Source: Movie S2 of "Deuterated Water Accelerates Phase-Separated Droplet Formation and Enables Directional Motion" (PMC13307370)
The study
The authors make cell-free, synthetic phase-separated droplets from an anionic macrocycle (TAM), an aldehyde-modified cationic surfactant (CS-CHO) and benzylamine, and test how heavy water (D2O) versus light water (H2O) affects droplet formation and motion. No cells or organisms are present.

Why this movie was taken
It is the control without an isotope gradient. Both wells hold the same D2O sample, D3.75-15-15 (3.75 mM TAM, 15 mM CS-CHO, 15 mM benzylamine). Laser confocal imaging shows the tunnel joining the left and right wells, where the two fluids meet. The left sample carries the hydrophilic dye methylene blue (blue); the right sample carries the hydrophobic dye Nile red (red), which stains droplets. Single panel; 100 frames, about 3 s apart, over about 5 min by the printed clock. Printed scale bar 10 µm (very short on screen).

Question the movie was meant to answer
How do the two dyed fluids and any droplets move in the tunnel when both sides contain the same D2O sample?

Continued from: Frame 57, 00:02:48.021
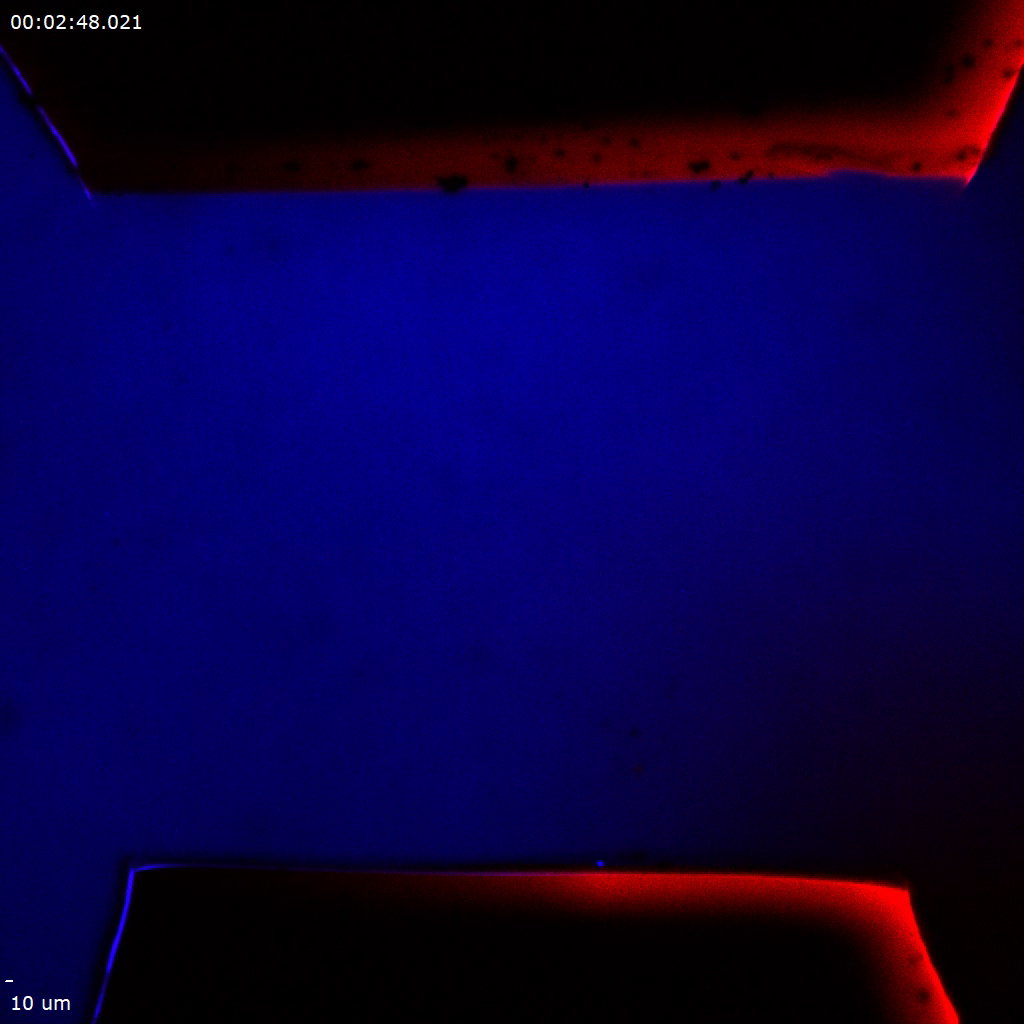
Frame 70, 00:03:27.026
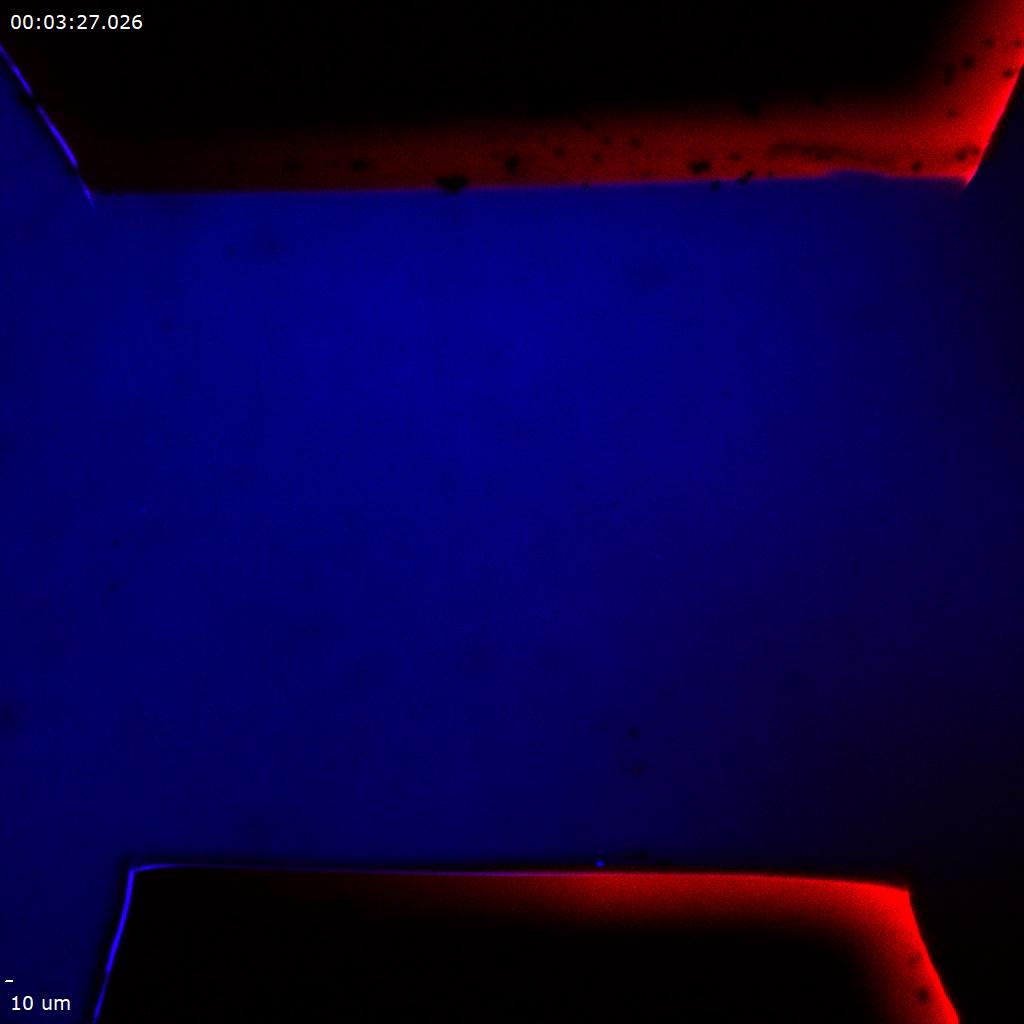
The joined fluids now change mainly by diffusion as the dye gradient flattens. Methylene blue continues to rise in the pocket by the lower right mouth and to fall near the upper right mouth, leaving a broad, more upright gradient with no moving front. Because both wells hold the same D2O sample, the dyes are the main deliberate composition difference left to even out, and neither fluid shows a sustained bulk push.

A few tracers reveal that very slow circulation persists. A methylene blue-stained speck near the left mouth moves toward the right well at about 1.2 µm/s, while another, right of centre, moves toward the upper wall and the left well at a similar speed. Two dark specks repeat this pattern, one on each side. Opposite directions argue against one pull on all droplets.

The lower wall continues to act as a sink for Nile red: its stain reaches deeper, by about 10 µm, and becomes more even, with the surface beside the pinned speck less bright. This fits slow redistribution of hydrophobic dye inside the wall material, though bleaching could also dim the surface. A methylene blue line grows along the same wall surface. The pinned speck holds its place, but its methylene blue signal has just begun to fall, so its exchange has not settled.

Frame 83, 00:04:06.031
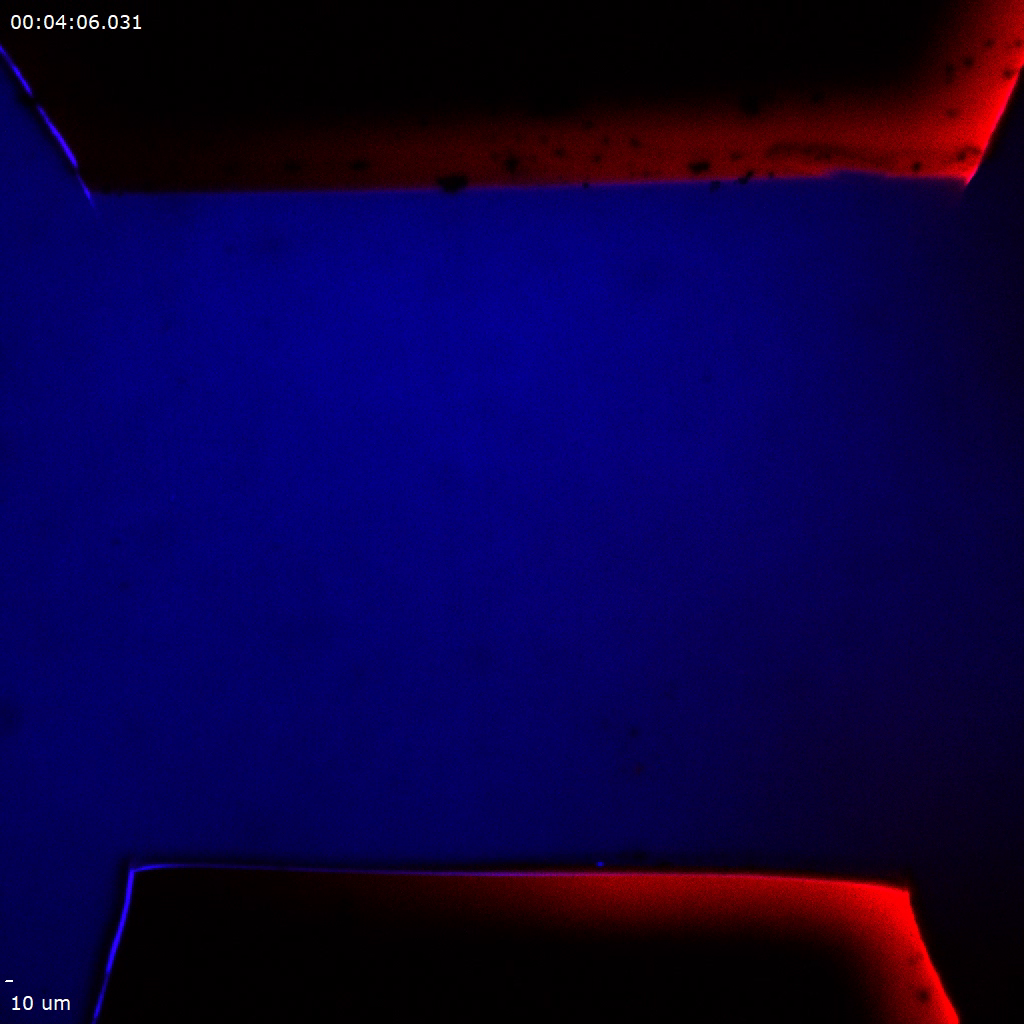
The joined fluids are in a slow, diffusion-led stage: methylene blue still rises by about a third in the pocket by the lower right mouth and falls by about a sixth near the upper one, leaving a nearly upright gradient into the right well. Slowing is expected as the gradient flattens, and with D2O on both sides there is no isotope difference to renew a drive.

One dark speck on the right side of the tunnel drifts about 30 µm toward the left well and upper wall, under 1 µm/s, while another near the left mouth moves about 17 µm toward the right. The two methylene blue-stained specks keep the same opposite paths at about 1 µm/s, the right-hand one now turning from the upper wall toward the left well. Opposing, slow paths favour weak residual circulation over a common pull toward one well. The dark specks exclude or block methylene blue, so they may be droplets or debris; several others stay fixed and are probably stuck to a surface.

The pinned speck stays beside the lower wall, but its methylene blue signal drops further although the fluid around it does not, so it may be dissolving, losing dye or bleaching. Nile red reaches about 10 µm deeper into the wall, consistent with slow diffusion inside it.

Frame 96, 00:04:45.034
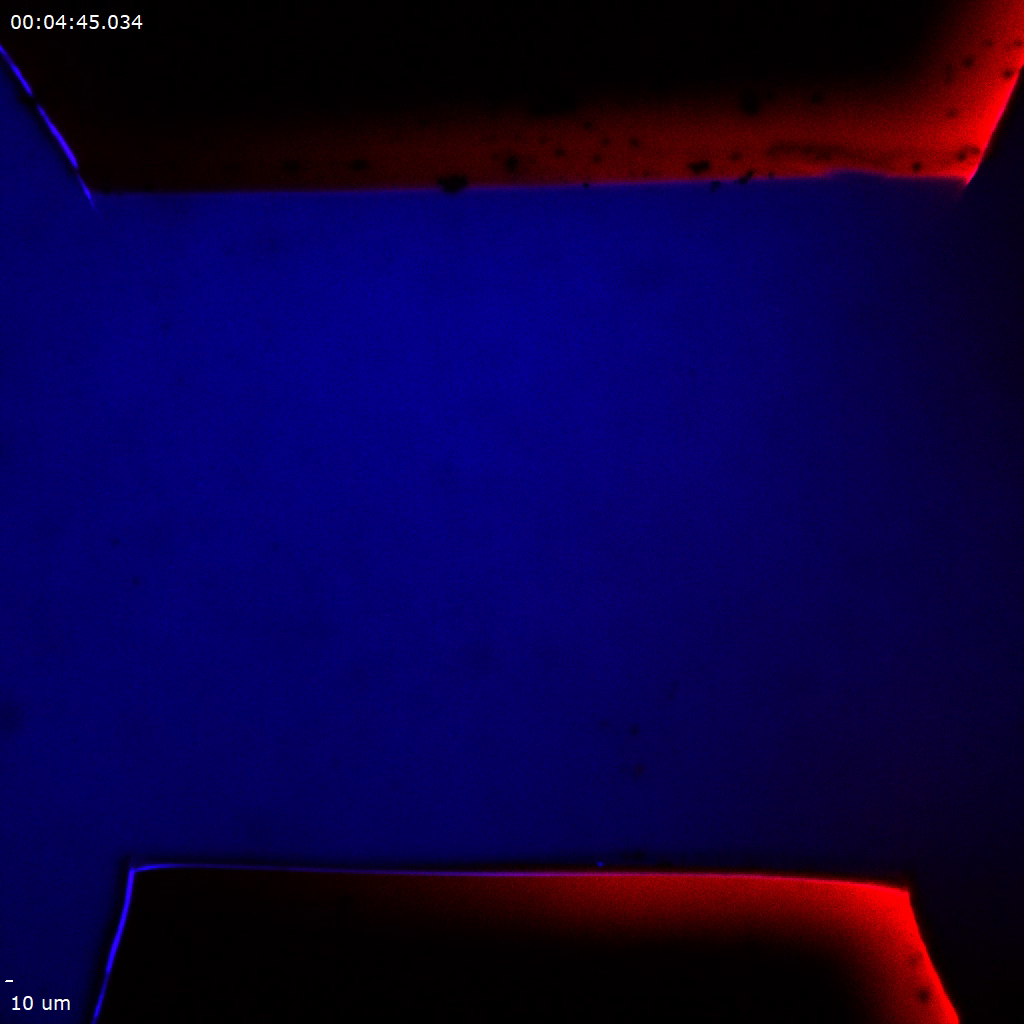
The joined fluids are now nearly still, but the methylene blue gradient into the right well keeps evening out: over 39 s its signal rises by roughly 14% in the lower right pocket and falls by roughly 12% near the upper right mouth, so the gradient turns slightly more upright. This is not equilibrium, since the right mouth still holds less dye. Diffusion slows as a gradient widens, and here it spans most of a millimetre, so further evening out should take many minutes.

The two dark specks keep their slow, opposite paths and both are slowing. The right-hand one drifts about 20 µm toward the left well and stays visible, while the one near the left mouth moves about 15 µm toward the right. Both travel at about 0.5 µm/s or less, supporting weak, fading circulation rather than a shared pull. Their neighbours stay fixed, and the methylene blue-stained specks fade from view.

The pinned speck holds its place but loses about another third of its methylene blue signal, continuing a steady decline while the surrounding fluid holds level; dissolution, dye loss, bleaching or a small focus change could each explain it. Nile red still advances in the lower wall, by about 8 µm to roughly 80 µm deep, as slow diffusion inside it would predict.

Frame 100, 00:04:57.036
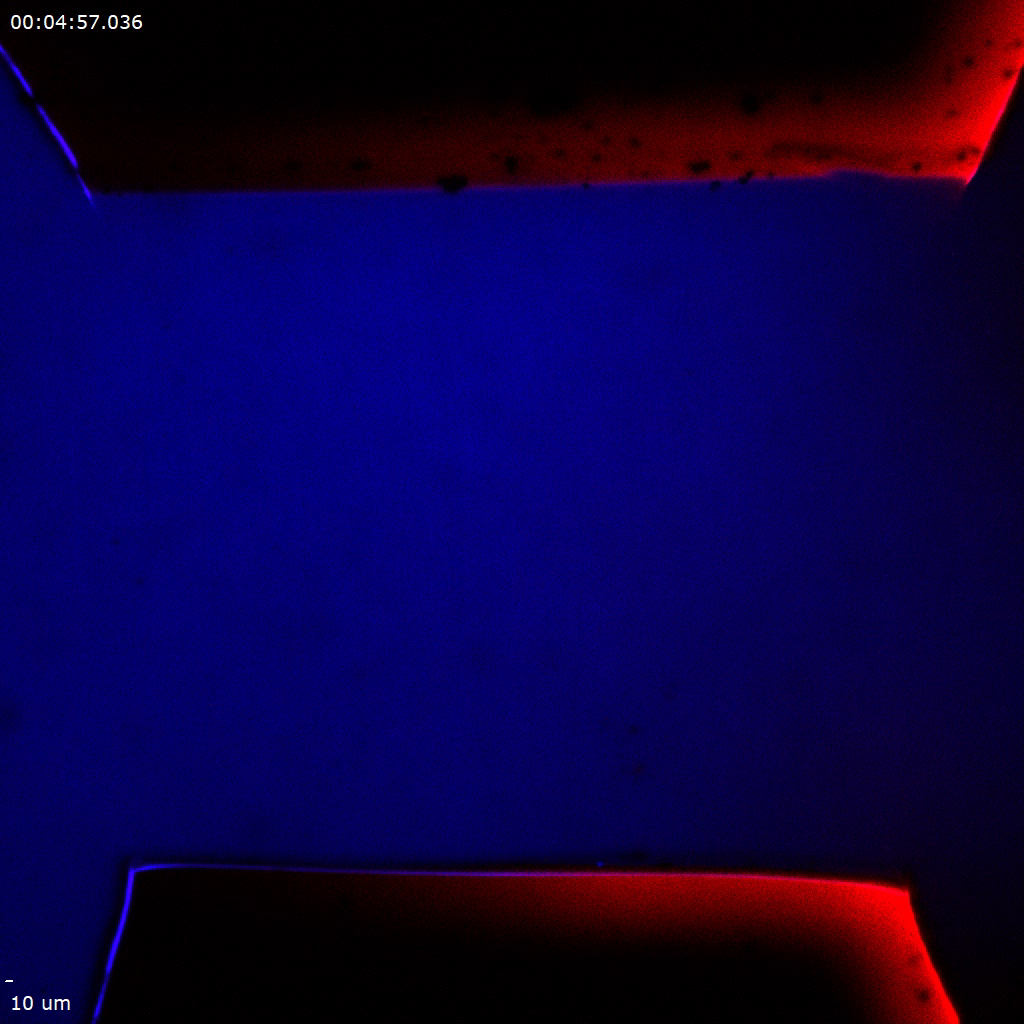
The joined fluids show no clear change over these last 12 s: the methylene blue gradient into the right well keeps its shape, and Nile red in the walls does not visibly advance. This is too short for diffusion to alter such a broad gradient noticeably, so the stillness means slow mixing, not equilibrium. One dark speck near the left mouth still creeps about 5 µm toward the right well, while its neighbours and the pinned speck stay put, so any remaining circulation is very weak.

Across the movie, strong motion occurred while an air gap was filling and closing; once it was gone, slow dye spreading and weak, inconsistent drift remained. That is what a D2O–D2O control should show if an isotope gradient is needed for sustained directed motion. It cannot prove that need alone, because few droplets were resolved and the early flow was probably driven by capillarity and pressure.

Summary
The system is a cell-free mixture in which CS-CHO and benzylamine probably form an imine surfactant that pairs with TAM, separating as droplets. Few are resolved here. At 0:00 a gap, almost certainly air, separates the two D2O samples. Until about 1:18 the Nile red-stained sample creeps in at about 4–5 µm/s at mid-tunnel and nearly 8 µm/s beside the upper wall, probably by capillary wetting, while the methylene blue front first retreats, then creeps back slightly. By 1:21 the liquids have joined along the upper wall, and methylene blue-stained fluid has surged across at 300 µm/s or more, probably driven by pressure and surface tension. The air pocket rounds up at 1:24, shrinks at 1:27 and has left the focal plane by 1:30, drawing fluid in from both sides. Residual flow decays within about 30 s, and by 2:09 bulk flow has nearly stopped. The dye border broadens as diffusion would predict, methylene blue fills the lower right pocket while thinning at the upper right mouth, and Nile red moves into the walls. The few drifting specks follow slow, opposite paths.

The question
The movie answers this partly. The fluids answer is clear: they move strongly only while the air gap fills and closes (0:00–1:30), with a rightward surge by 1:21 and brief inflow from both sides by 1:30. Afterwards they mainly interdiffuse, with no sustained push toward either well. The droplet answer is weaker. Specks stream with the early flow; later ones near the left mouth drift rightward while those right of centre drift toward the upper wall and left well, at about 1 µm/s or less and slowing. This fits fading circulation without isotope-driven migration, but early flow would mask any modest directed motion. In the companion movie with H2O on the left, the same detection finds roughly 10–20 Nile red droplets in the tunnel soon after joining, against none or one here. There too an air pocket closes, and Nile red-stained fluid itself floods leftward within about 6 s, so bulk flow must be separated from any isotope effect.

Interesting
1. The walls absorb Nile red. The squared depth of the stain in the lower wall grows linearly with time from 2:09 to 4:57, reaching roughly 80 µm, as diffusion into a permeable polymer would give. PDMS is known to absorb Nile red strongly (PMC7961674), though the wall material here is not stated. Depletion could make droplets harder to see. Test with glass or coated walls and dye alone.

2. Methylene blue accumulates on wall surfaces: a line lengthens along the lower wall toward the right well, and the upper left wall edge about doubles in signal from 2:09 to 4:57 while the adjacent fluid stays almost level. This makes a purely optical edge effect less likely. TAM-rich material may coat the wall and bind cationic dye, or the wall may bind it directly. Test walls without TAM, and rinse.

3. The pinned speck lost most of its Nile red and gained methylene blue by 2:09, suggesting dye exchange; after about 3:20 it lost more than half its methylene blue signal, so it may be dissolving, losing dye or bleaching. At 1:24 and 1:27 a bright droplet appears in both dyes at displaced positions, more likely one droplet moving between channel scans than two separate ones. Test with simultaneous detection, single-dye controls and bleaching recovery.

